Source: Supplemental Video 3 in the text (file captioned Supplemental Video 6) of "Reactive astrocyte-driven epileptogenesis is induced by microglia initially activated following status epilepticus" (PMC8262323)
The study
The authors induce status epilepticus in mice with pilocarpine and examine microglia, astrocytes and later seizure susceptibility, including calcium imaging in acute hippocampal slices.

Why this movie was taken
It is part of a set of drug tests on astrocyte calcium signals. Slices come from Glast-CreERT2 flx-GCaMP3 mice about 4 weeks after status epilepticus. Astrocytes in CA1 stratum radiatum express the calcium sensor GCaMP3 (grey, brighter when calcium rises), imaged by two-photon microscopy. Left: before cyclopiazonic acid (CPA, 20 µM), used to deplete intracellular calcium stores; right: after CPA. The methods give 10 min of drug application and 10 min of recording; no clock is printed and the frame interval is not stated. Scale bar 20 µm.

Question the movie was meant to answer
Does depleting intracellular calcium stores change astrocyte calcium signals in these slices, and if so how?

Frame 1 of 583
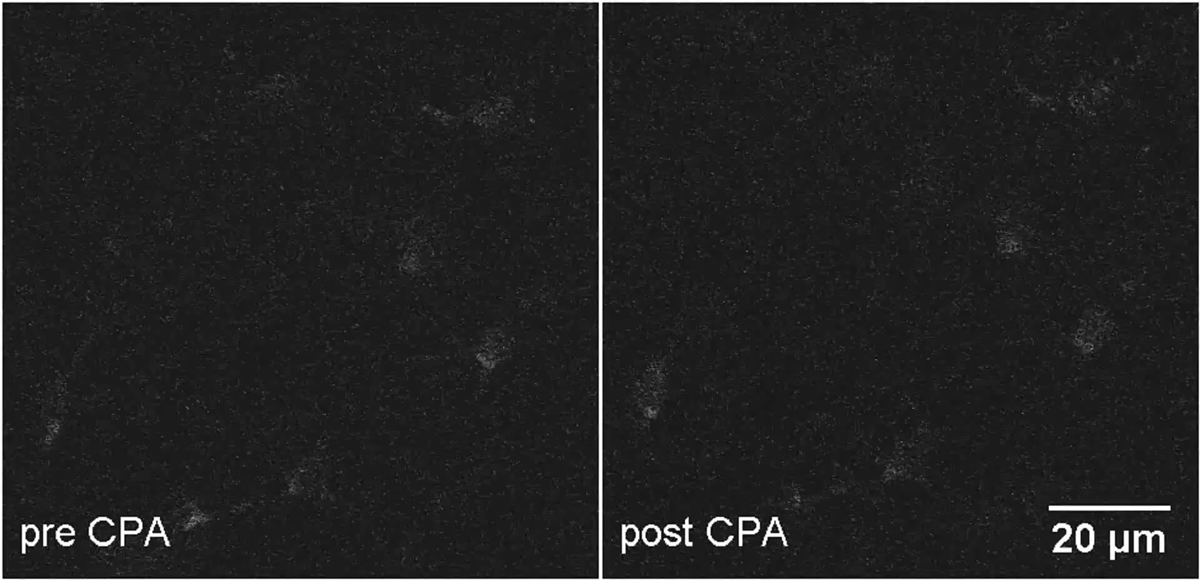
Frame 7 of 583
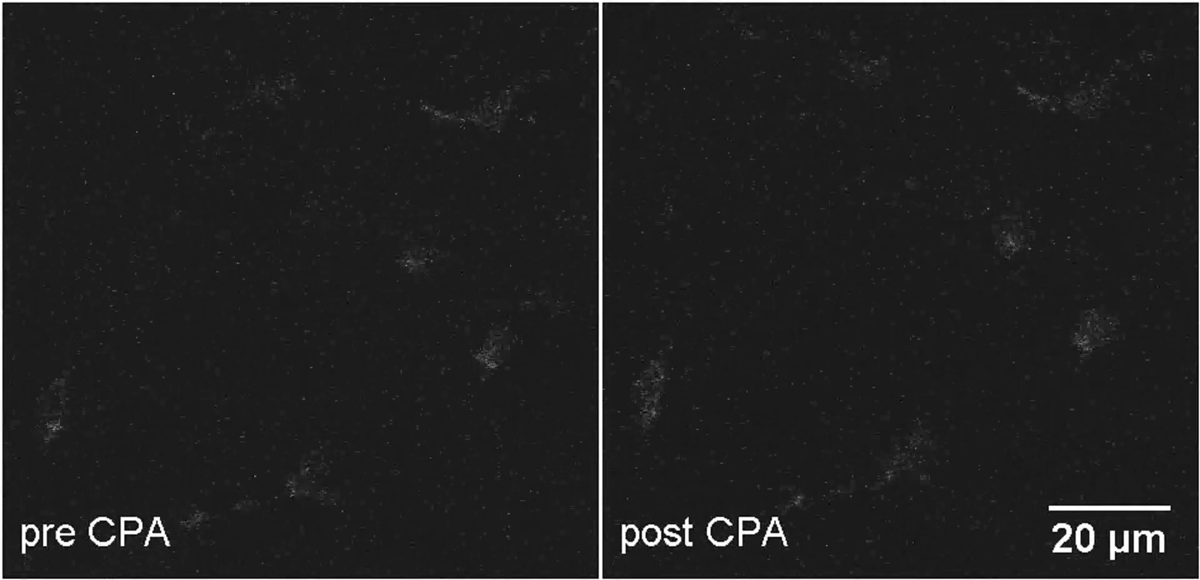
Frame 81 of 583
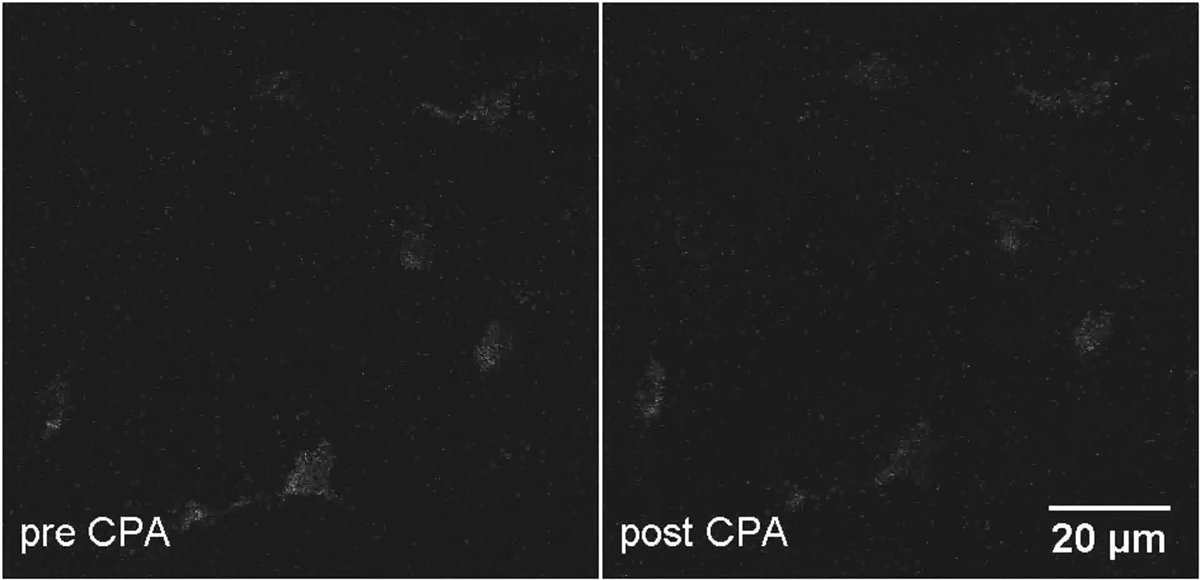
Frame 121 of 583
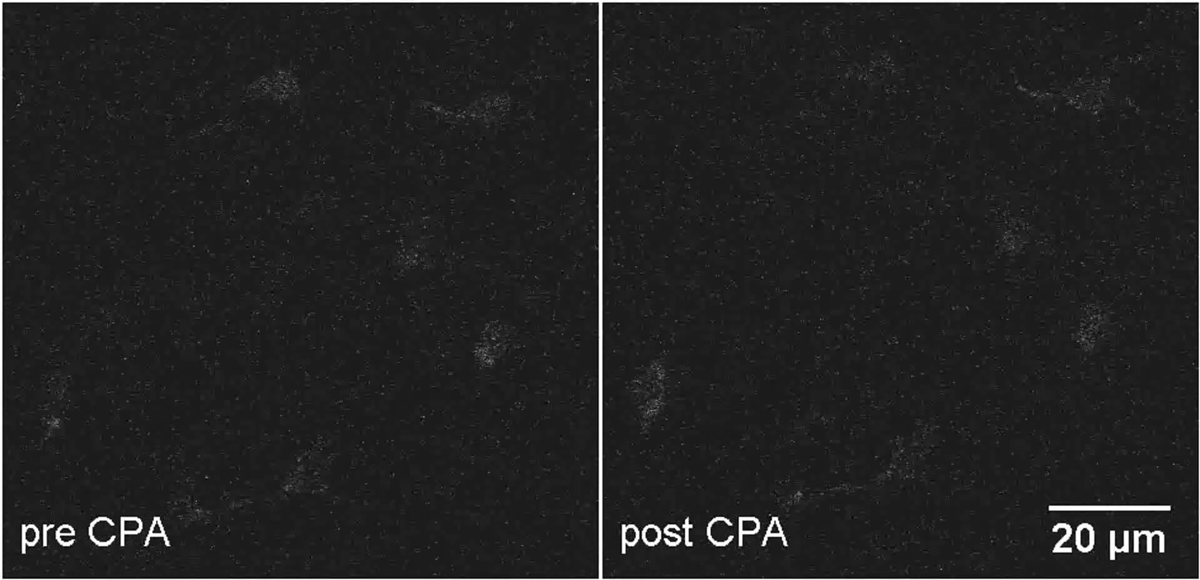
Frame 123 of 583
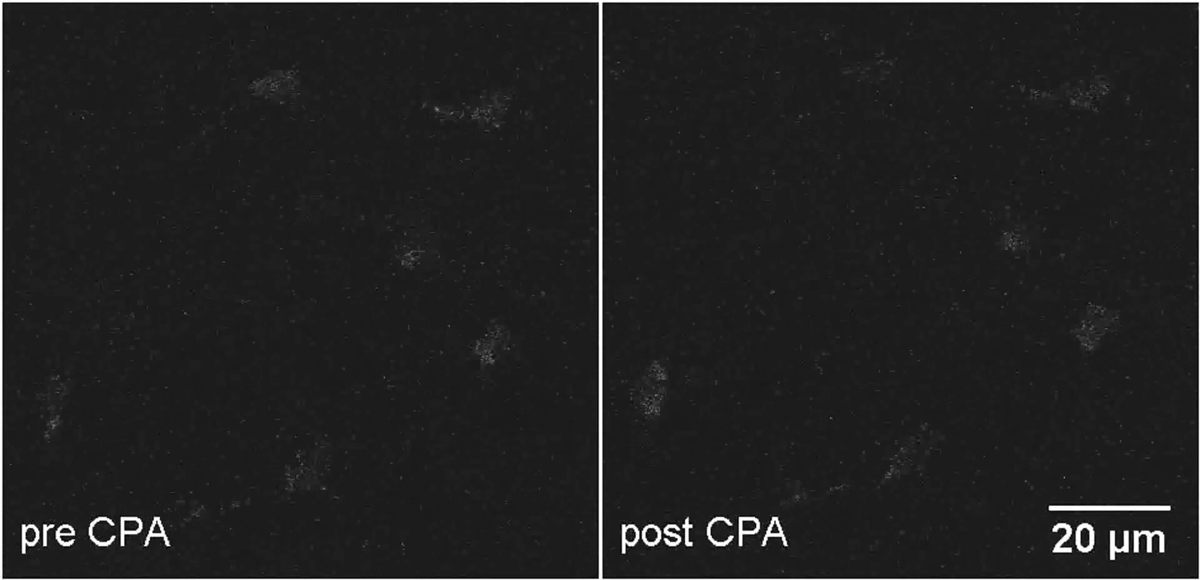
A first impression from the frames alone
CPA seems to remove the amplification of calcium events more than their initiation. Seen: before CPA four somata fire fast transients, some joined to processes. After CPA only weak patches, brief spots and two slow rises in one soma remain. By the single threshold in the notes, separate rises are about as many (73 before, 70 after), but strong ones fall from 35 to 8. Established: CPA blocks SERCA, so IP3-sensitive stores cannot refill. Inference: local starts continue, through entry or residual release, but no longer recruit enough store release to fill a process or soma. That is more specific than 'activity falls'. Weak counts may include noise, and one slice without vehicle leaves rundown open.

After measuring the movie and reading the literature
CPA silences astrocyte bodies, spares scattered local flashes
In one brain slice, a drug that blocks refilling of internal calcium stores stopped nearly all strong calcium surges in the four active astrocyte bodies, while small flashes elsewhere in the field showed no detectable fall in number, though their source is unknown.

Limits first: one compressed movie, one slice, no vehicle. The test the claim most needs, a vehicle pair, cannot be run here.

Astrocyte calcium can come from internal stores or across the membrane. The first reader saw strong events fall after CPA while the total hardly changed, and proposed that CPA spares initiation and removes amplification.

The strong loss is real. After drift correction and masking of codec keyframes, rises above six sigma in six somata fell from 30, all in four cells, to 3; inverted traces gave none. All four active somata lost events. One of them brightened yet went from seven to none, so focus loss cannot explain it; another dimmed strongly, so focus may contribute there.

The equal total does not carry its meaning. At three sigma I count 40 against 35, but inverted traces yield 20 and 21, and cell-free discs exceed somata at three and even six sigma. Beyond two slow rises in one soma, no somatic starts stand above background. Figure 2B plots what appear to be these same cells, four of five nearly flat after CPA. The paper reports amplitude, no CPA frequency, and uses somatic regions only.

Nor do starts visibly recruit somata: before CPA 25 of 30 soma-touching events include the soma in their first frame. Eight follow a nearby patch, against 4.6 by shuffling, which is borderline.

Away from somata, patches do not detectably fall: 42 v 58 (p 0.13), or 26 v 24 at a stricter threshold, with two or fewer inverted patches per panel. Many look branched or ring-shaped. Size does not differ significantly. Total off-soma active area halves, but not once the left cell's quadrant is removed. A moderate fall is not excluded.

Other movies both help and hurt. Under 2-APB somata (35 to 8) and patches (186 to 66) both fall, so the test can find a loss, and sparing repeats in 0 of 1 other store-release drug movies. Under TTX somata hold (23 v 27), but patches rise 78 to 146, so counts can drift between recordings and could hide a CPA fall. The unpaired IP3R2-knockout movie was too noisy to decide.

Best reading: a split by compartment, somata needing refilled stores and scattered patches needing them less (0.55). Membrane entry or residual release, and which cells own the patches, are untested. The split is known in kind from IP3R2-deficient astrocytes. What is left as new is an off-soma count under CPA in one slice. Raw data, process regions, vehicle slices and calcium-free CPA would settle it.

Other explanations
1. First reader's version (starts spared, amplification lost in the same events), about 0.1. For: two slow low rises in one soma; before CPA 8 of 30 soma-touching events follow a nearby patch within 15 frames, v 4.6 by shuffling (95th percentile 8; 7 of 28 v 3.1, percentile 6, at the stricter threshold), borderline. Against: 25 of 30 already include the soma in their first frame; no weak somatic starts above background. Frame interval is unknown, so fast spread could be missed.
2. Weak events are noise or codec residue: explains most weak soma counts (0.9), patches less likely (0.15). For: about 70% of cell-free pixel values are unchanged frame to frame. Against: 58 v 1 positive to inverted, branched and ring shapes, no clear 8-pixel alignment, though counts are small.
3. Rundown, bleaching, focus: about 0.1 as main cause of soma loss. For: no vehicle; somata 3, 4 and 6 dim, soma 6 to about 1, so its loss (9 to 1) may be partly focus; pre panel drifts about 7 half-pixels. Against: somata 1 and 5 stay bright; TTX pair shows no loss, but is another slice.
4. Store-operated entry produces the two slow rises: possible, untested, two events in one cell.
5. A general between-recording rise in patches hides a CPA fall: about 0.25; TTX pair (78 to 146, p 6.5e-06 treating patches as independent) shows it can happen.

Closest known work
Nearest opened: PMC8262323 (source): same slices and, by trace match, the same cells; reports somatic amplitude loss, Fig 2B shows event loss. Left as new: the off-soma count under CPA. PMC4829431 (opened): says Itpr2-/- astrocytes lose somatic signals while process signals remain (citing Srinivasan 2015, Kanemaru 2014); same split, but by gene loss in healthy tissue, not CPA after status epilepticus. PMC8533159 (review, opened): IP3R2 loss reduces the number of microdomain events but does not abolish calcium increases; cites Rungta 2016, titled as influx-driven fine-process transients in adult hippocampus. Rungta 2016 was not found in the open collection. Two ids I tried from memory, for Srinivasan 2015 and Agarwal 2017, could not be opened. Whether any of these used CPA is unchecked. PMC5330534 (search abstract only): model of two spatially separated calcium pathways in astrocytes.

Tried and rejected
Raw panel means (keyframe spikes). Weak-threshold soma counts (equal background). Locally normalised patch counts 196 v 271, replaced by absolute thresholds. Smaller patch size after CPA (p 0.26). Off-soma total fall as a general effect (goes when the left cell is excluded). Patches as triggers of soma events (borderline). IP3R2KO movie as a test (unpaired, inverted soma counts as high as positive). File captions do not match contents: s255 is PLX5622, s257 TTX, s259 2-APB, so printed labels were used.

